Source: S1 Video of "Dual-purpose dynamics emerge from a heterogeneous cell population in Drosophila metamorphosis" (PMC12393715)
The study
The authors combine live imaging of Drosophila melanogaster pupae with computer simulations to study muscle remodelling in metamorphosis, in particular the behaviour of sarcolytes (fragments of larval muscle) and of the cells around them.

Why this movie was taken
It is part of the basic description of sarcolytes in the abdomen of live, untreated pupae. The pupae carry fTRG-Unc89, a GFP fused to the muscle protein UNC-89, which labels muscle and sarcolytes; it is shown in grey. The pupal case was removed over abdominal segments 1-4 and the animals were imaged on a confocal microscope with a 10x objective. Columns #1, #2 and #3 are three individuals. Upper row: original images, brightened to a common degree. Lower row: signal intensity difference between consecutive images taken 3 min apart; brighter pixels changed more. The clock at top left gives time after puparium formation (h:min), from 20:00 to 53:51. The file has about 204 frames, so roughly 10 min per frame on average. No scale bar is visible in the frames supplied.

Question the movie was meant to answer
How much do the labelled objects move, how are they arranged, and does either differ over time or between individuals?

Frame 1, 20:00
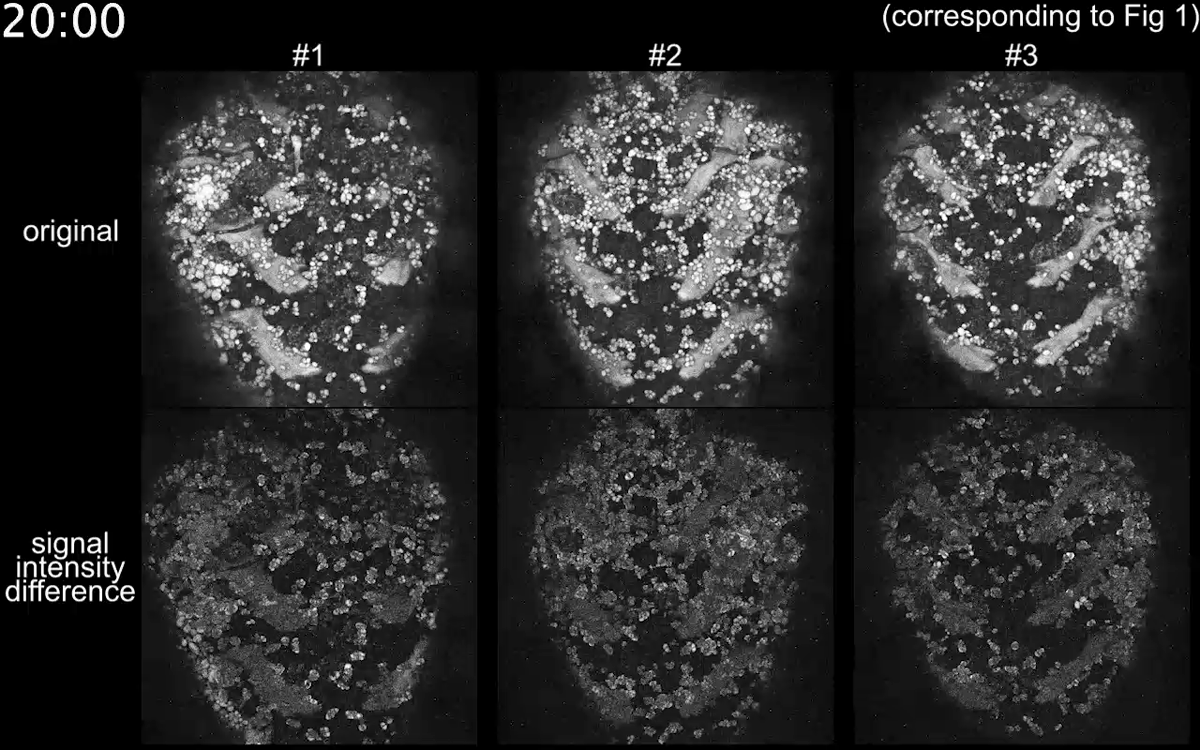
The dorsal abdomen of each pupa is in the middle of replacing its larval muscle. In metamorphosis most larval abdominal fibres break down into rounded pieces, the sarcolytes, which drift in the hemolymph among fat body cells and hemocytes. From other work, hemocytes engulf and digest them, while a few larval muscles, including the dorsal internal oblique muscles, are spared and remodelled for use at eclosion. Obscurin-family UNC-89 belongs to the sarcomere's M-line, so the GFP fusion marks both intact fibres and their debris; hemocytes, fat body and epidermis are unlabelled and must be inferred.

At 20 h, fragmentation is already extensive in all three animals: hundreds of bright round sarcolytes, varied in size, lie singly or in clumps. Paired oblique bands, repeated by segment and slanting toward the midline, are still whole and are probably the spared muscles. Sarcolytes crowd over the flanks and leave unlabelled gaps centrally; animal #1 has an especially dense lateral cluster.

In the difference images many sarcolytes stand out above the fainter muscles, suggesting they shift within 3 min, although brighter objects also give larger differences. The series will test whether this mobility and arrangement change with age or between individuals.

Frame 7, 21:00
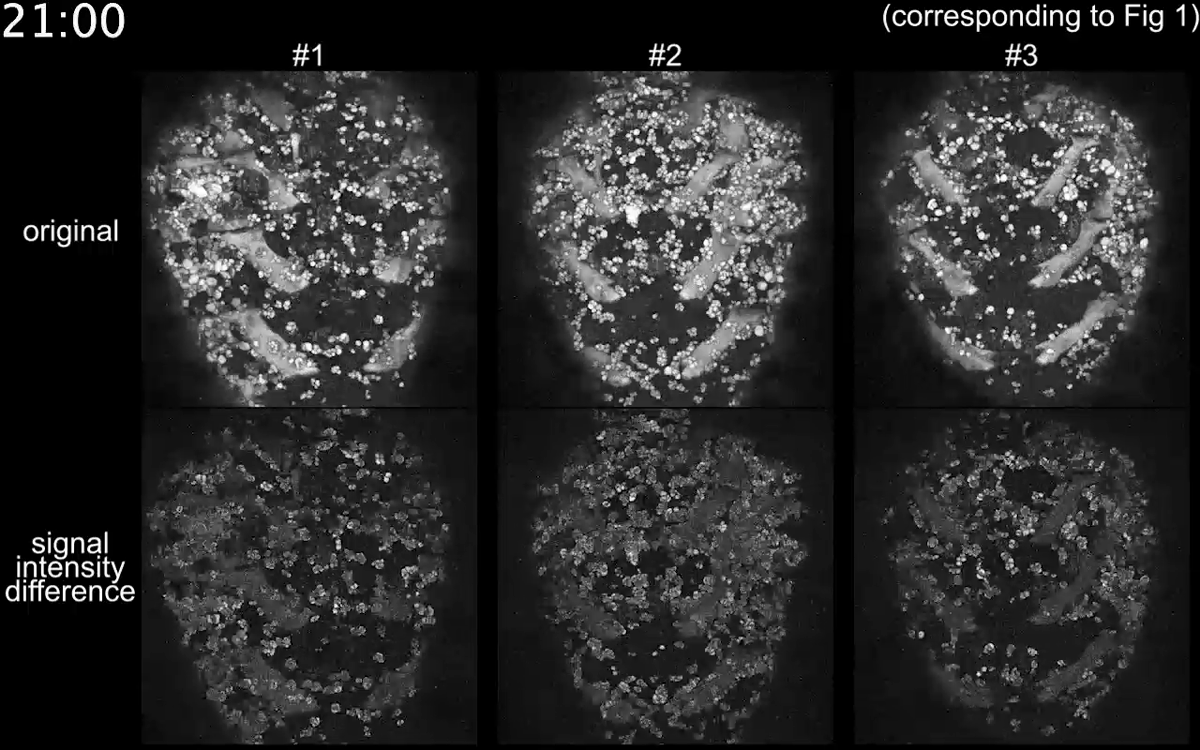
Over this hour the sarcolytes reshuffle while the oblique muscles keep their places, which supports the idea that the debris is loose in the hemolymph and the spared fibres stay anchored to the body wall. In #1 the dense lateral cluster loosens step by step: its brightest core shrinks, and the large round sarcolytes behind it give way to smaller, sparser ones. They have probably been carried off, sunk deeper or broken up further. One hour of this signal cannot separate those from digestion by hemocytes, which are unlabelled.

Fewer sarcolytes now overlie the muscles in #3, and those fibres have cleaner outlines. In #2 a compact bright clump appears near the midline from about 20:39 and persists, so pieces can gather as well as disperse, or rise from below.

Sarcolytes still dominate the difference images over the fainter muscles in all three animals. Unlabelled gaps remain between the clumps, perhaps filled by fat body cells.

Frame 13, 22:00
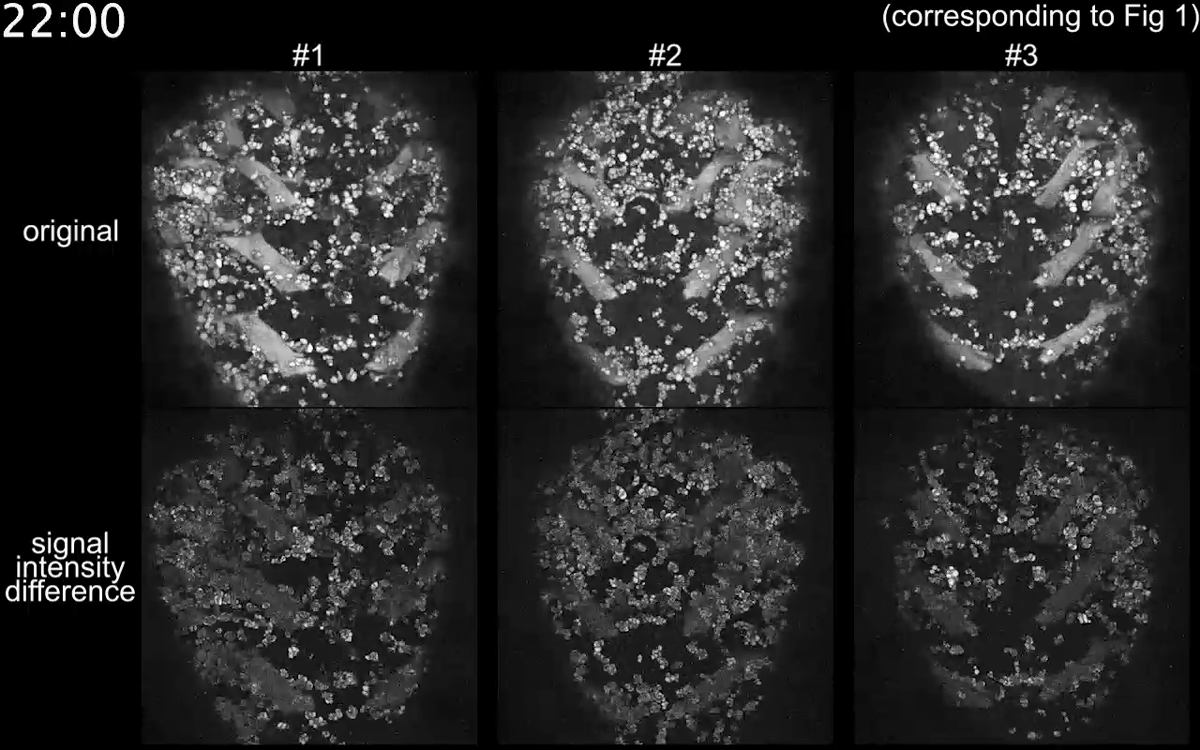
The sarcolytes keep being rearranged around the anchored oblique muscles, and their local groupings prove short-lived. The compact midline clump in #2, which I described as persisting, disperses early in this hour. That is faster than I would expect for digestion, so the pieces probably separated or shifted in depth. By 22:00 sarcolytes there curve around a small rounded gap, perhaps the edge of an unlabelled fat body cell.

In #3 the sarcolytes leave a lane along the anterior midline, clear from about 21:39 and still open at 22:00. The dorsal vessel runs along this line, so the vessel itself might keep it open, although it cannot be made out here. Flow driven by heartbeat is a weaker guess, because in other pupae the heart rate has fallen to about 26 beats per minute by the end of the first day (PMC4565115). In #1 the lateral cluster dims further, while the muscles on the opposite flank become easier to see, probably because overlying debris has moved.

Sarcolytes still give the strongest 3-min differences in all three animals, with no clear overall slowing. The pattern of gaps differs between individuals, whereas the segmental muscle layout is shared.

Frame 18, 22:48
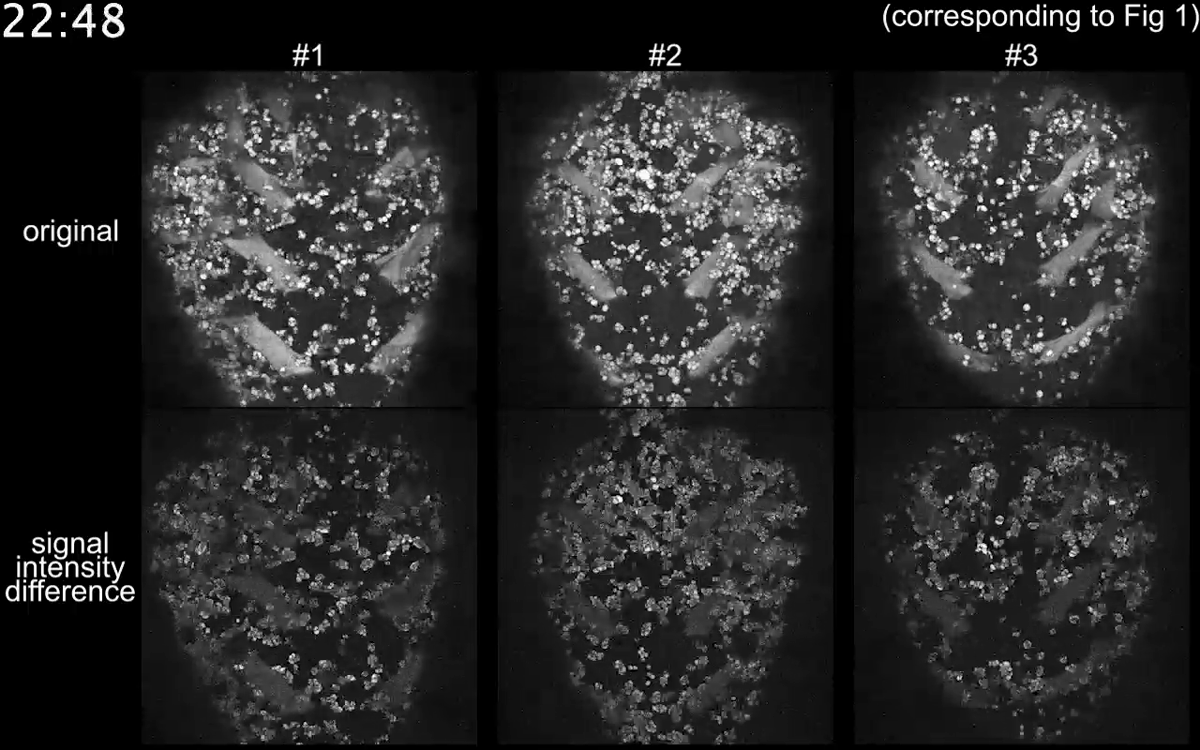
The sarcolytes keep exchanging neighbours within tens of minutes while the oblique muscles hold their positions, so the debris still behaves as a loose suspension around anchored fibres. In #2 the small rounded gap is lost by 22:18, and a compact bright group gathers nearby, anterior to it at the midline, and is still there at 22:48. If an unlabelled fat body cell made that gap, it was probably mobile too, or it sank out of view. The group could be sarcolytes packed together or held by hemocytes, but this label cannot tell which.

In #1 the lateral cluster has lost its bright core and its pieces are spread more evenly, while the mid-segment muscle on the opposite flank now shows a clean, fanned outline. In #3 sarcolytes curve around a rounded anterior gap beside the midline lane, which stays largely open, consistent with a lasting structure or flow there.

Sarcolytes still outshine the muscles in the 3-min differences in all three animals, so I see no clear slowing yet.

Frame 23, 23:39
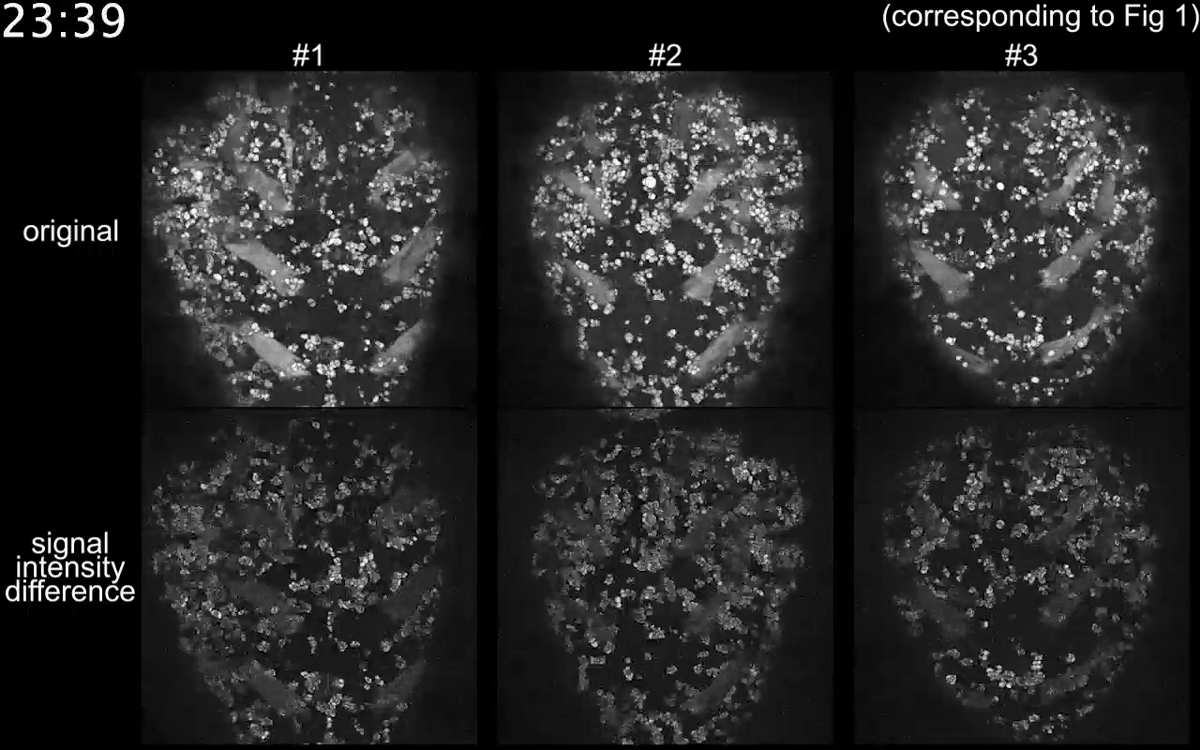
The sarcolytes are still changing neighbours within tens of minutes, and what looked like one dense group in #2 is loosening. Its bright pieces stay together at the anterior midline until about 23:18; by 23:39 mainly one large round sarcolyte stands out among smaller ones. That outcome fits packed pieces separating or shifting in depth better than wholesale digestion.

In #1 sarcolytes gather at the midline between the second pair of oblique muscles, leaving an emptier region behind them, probably occupied by unlabelled fat body cells. A few bright pieces also reappear in its lateral cluster, so the earlier dimming there was at least partly redistribution.

In #3 a few pieces lie across the anterior midline lane by 23:30, but it remains only about a third as densely occupied as the flanks, so a lasting structure there is still a fair guess.

The oblique muscles stay near their places but are shrinking: clearly visible fibres in #1 and #3 are now about a fifth to a quarter shorter than at 20:00, and those in #3 are much dimmer. Debris cannot produce a steady shortening in fibres with clean outlines, so this probably is early remodelling. In other pupae the spared dorsal internal oblique muscles atrophy on this second day (PMC4785973). Sarcolytes still dominate the 3-min differences in all three animals.

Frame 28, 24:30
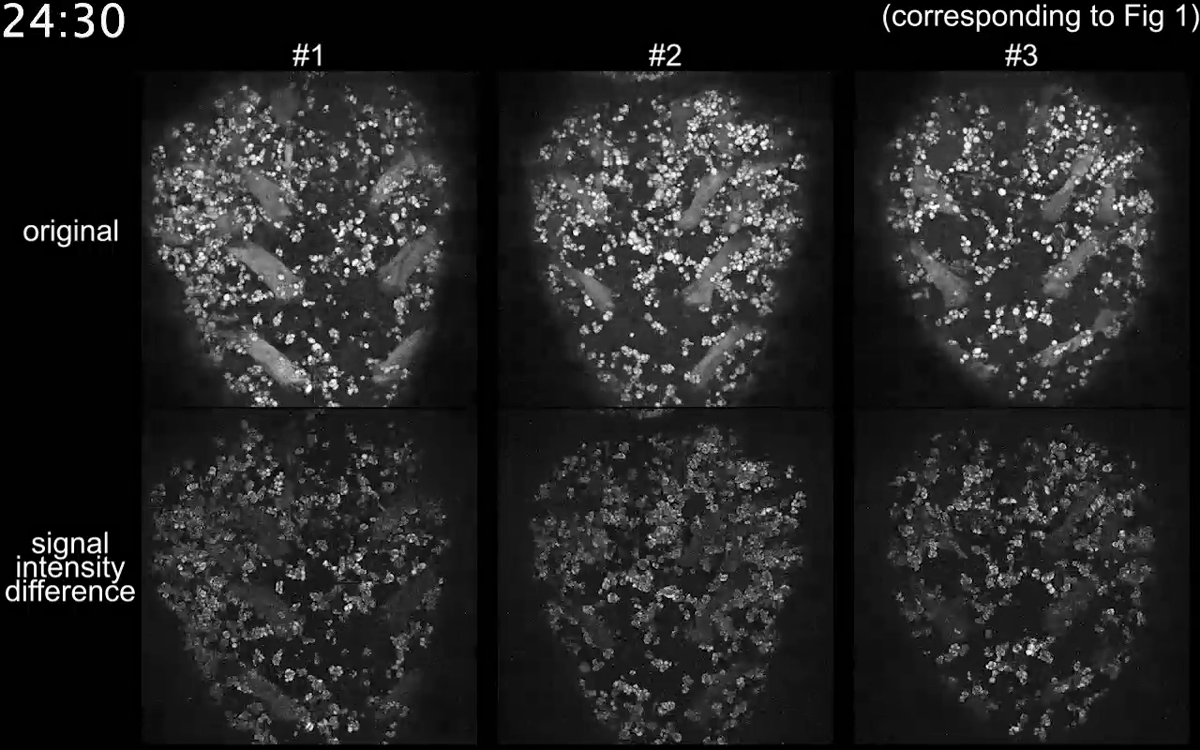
The sarcolytes are mixing into a more even spread, as expected of loose pieces carried by hemolymph or nudged by unlabelled cells. Nudging may matter more: in other pupae at 16 h, fat body cells swim actively through the abdomen, and neighbours move independently, which argues against strong flow (PMC12148041). In #3 the arc of sarcolytes between the hindmost oblique muscles breaks up from about 24:00, and by 24:30 its pieces lie scattered farther forward across the midline. In #1 the midline gathering likewise thins out, and small pieces enter the emptier region behind it. If fat body cells fill that region, they probably shift too, or debris passes over them.

In #2 the large round sarcolyte keeps roughly its place until about 24:09 while its neighbours change, then is no longer distinguishable by 24:18. Such a quick loss suggests that it moved, sank or came apart rather than being digested.

Debris also clears from one anterior oblique muscle in #2, exposing its outline, while the opposite one becomes more obscured, so cover alters how well a fibre is seen. It is not the whole cause, because uncovered fibres in all three animals are also becoming narrower and dimmer, as in early remodelling.

Sarcolytes still dominate the 3-min differences in all three animals, without clear slowing.

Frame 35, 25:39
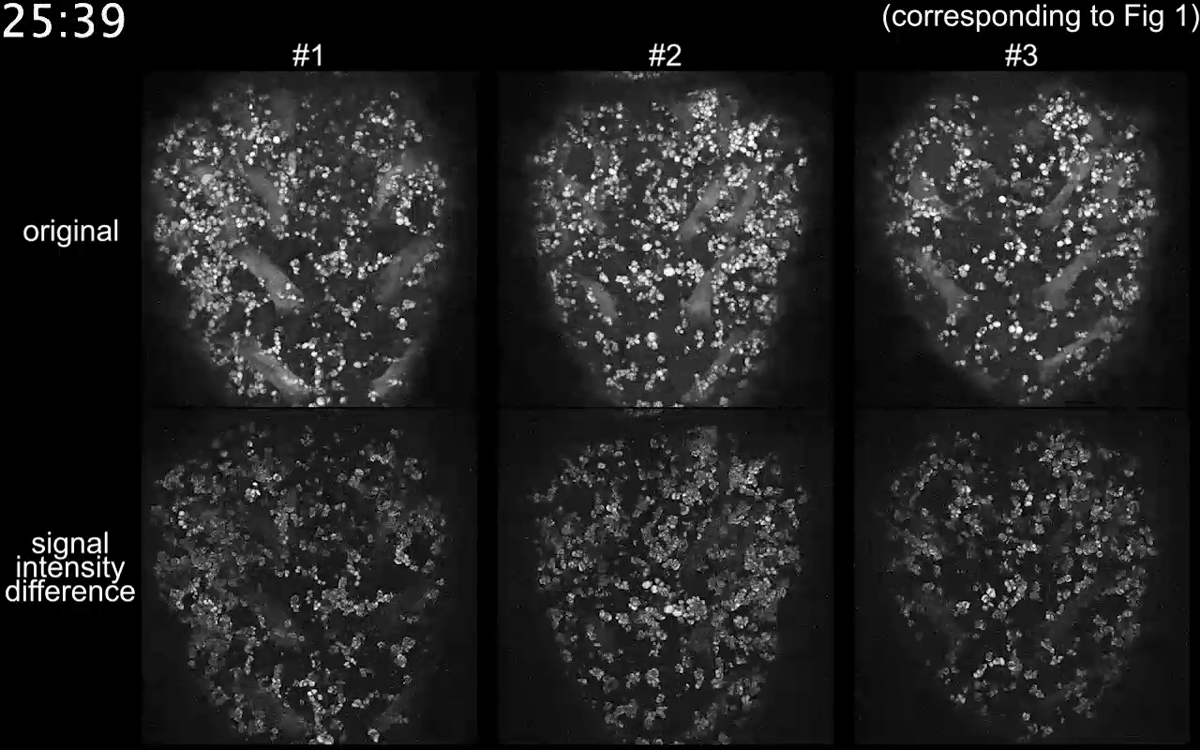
The sarcolytes keep spreading into space they had left open, while the oblique muscles begin to change position as well as shape. The second pair slides back by about one sarcolyte's width and starts to swing toward the body's long axis, with thinner, dimmer fibres. Their attachments are probably being carried along as the abdomen is reshaped. In #3 the central gap between the muscles is crossed by scattered pieces by 25:39, and the group that lay behind it has thinned, so redistribution explains this better than local clearance. In #1 more small sarcolytes lie along the posterior midline, in the formerly emptier region.

Rounded unlabelled gaps bordered by sarcolytes stand out on an anterior flank in each animal. The one in #3 is the gap I noted at 22:48, so it has held for about three hours, and the one in #2 has been forming since about 25:00. In #1 pieces gather around one over the foremost oblique muscle. Each gap is several sarcolytes wide, which would fit fat body cells excluding debris, though such long-held gaps could also lie over fixed tissue.

In #2 a large bright sarcolyte is again distinct near the midline from about 25:18. I cannot say it is the earlier one, but its appearance shows that large pieces can come into view as well as vanish.

Sarcolytes still dominate the 3-min differences in all three animals, without clear slowing.

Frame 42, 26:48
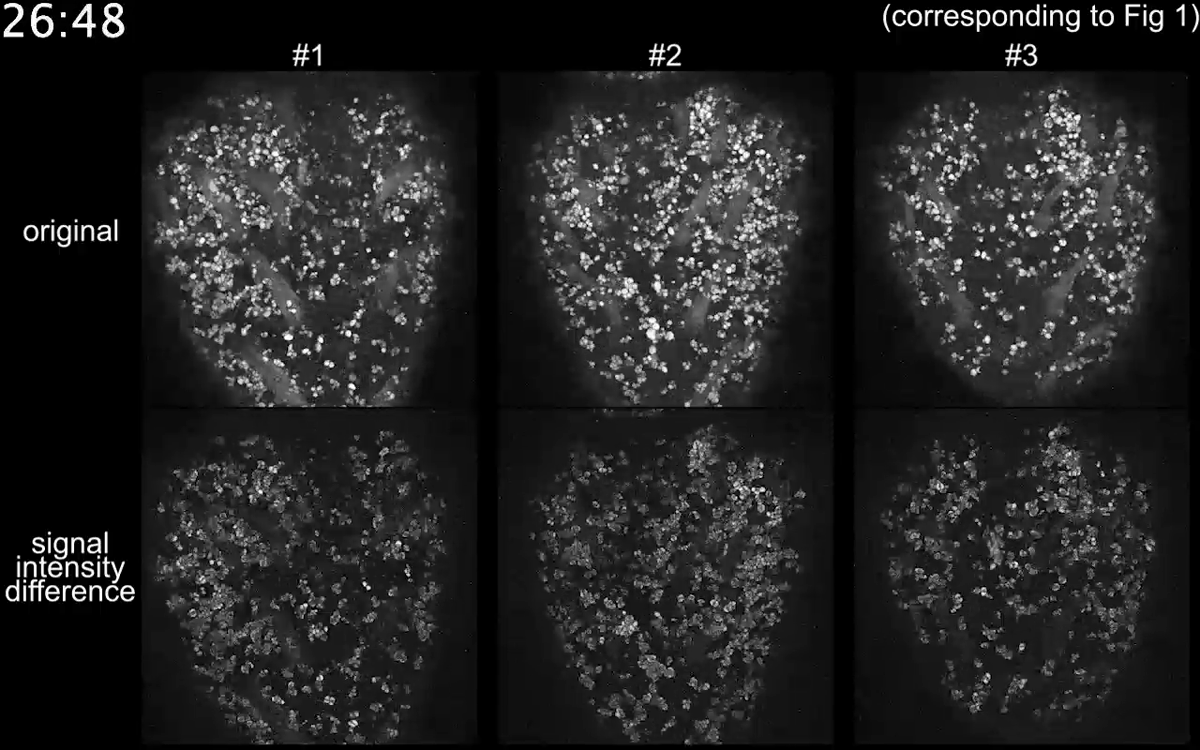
The oblique muscles are being carried to a new orientation. Between 25:39 and 26:48 the second pair swings by roughly 5 to 12 degrees toward the body's long axis and slides farther back, while the hindmost pair starts to leave the view. The fibres are thinner and dimmer too. In other pupae the spared muscles change position and orientation while they atrophy (PMC4785973), which fits, although a reshaping body wall must also move their attachments.

The sarcolytes close over two of the rounded anterior flank gaps. In #1 pieces now lie across the space over the foremost oblique muscle, and in #3 they occupy a gap that had lasted about four hours. The gap in #2 stays open, so these spaces are not all equally brief. Moving or sinking fat body cells, or passing debris, could each close them.

New groupings form at the same time. In #2 sarcolytes line up along the posterior midline from about 26:18, then pack into two bright clumps that are still there at 26:48. In #1 pieces gather on the anterior flank opposite the lost gap. Pushing by unlabelled cells, hemolymph flow or capture by hemocytes could each do this.

Sarcolytes still dominate the 3-min differences in all three animals, so their mobility has not clearly fallen.

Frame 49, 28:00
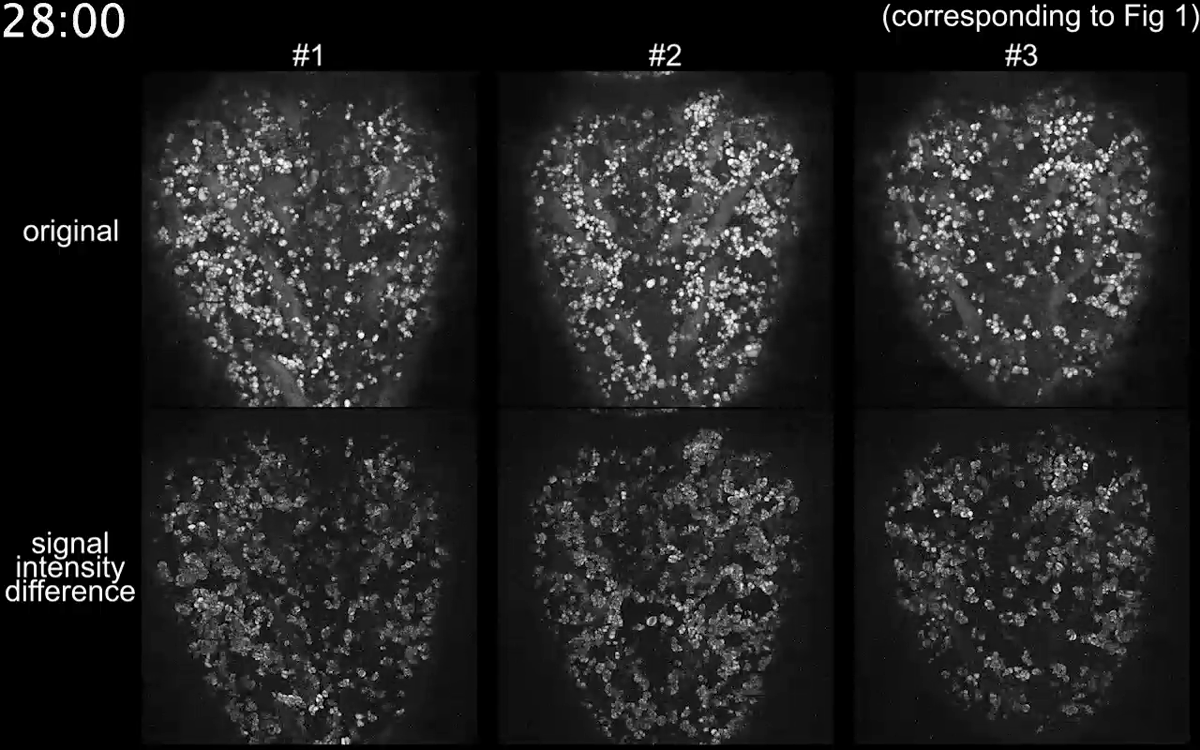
The sarcolytes are again being repacked around unlabelled space. In #2 the two posterior midline clumps shrink and loosen by about 27:18. Sarcolytes then line the inner sides of the posterior oblique muscles, leaving an emptier midline region between them that is crossed by only a few pieces at 28:00. Unlabelled fat body cells may have moved in and pushed the debris aside, or the pieces may have sunk; digestion in half an hour seems less likely.

In #1 sarcolytes go the other way, gathering along the posterior midline while a narrow anterior midline lane stays fairly open. The same region can thus fill in one animal as it empties in another.

The oblique muscles continue to swing lengthwise and slide back. The second pair, set at about 40 to 45 degrees from the transverse axis at 20:00, now lies at about 60 degrees or more, and its UNC-89 signal is less than half as strong, while the sarcolytes have dimmed little.

The anterior sarcolyte cluster just off the midline in #2 keeps its place throughout, yet it remains bright in the 3-min differences. Its pieces are therefore probably jostling or being exchanged within a confined pocket, so a stable group need not mean immobile sarcolytes. I see no clear slowing in any animal.

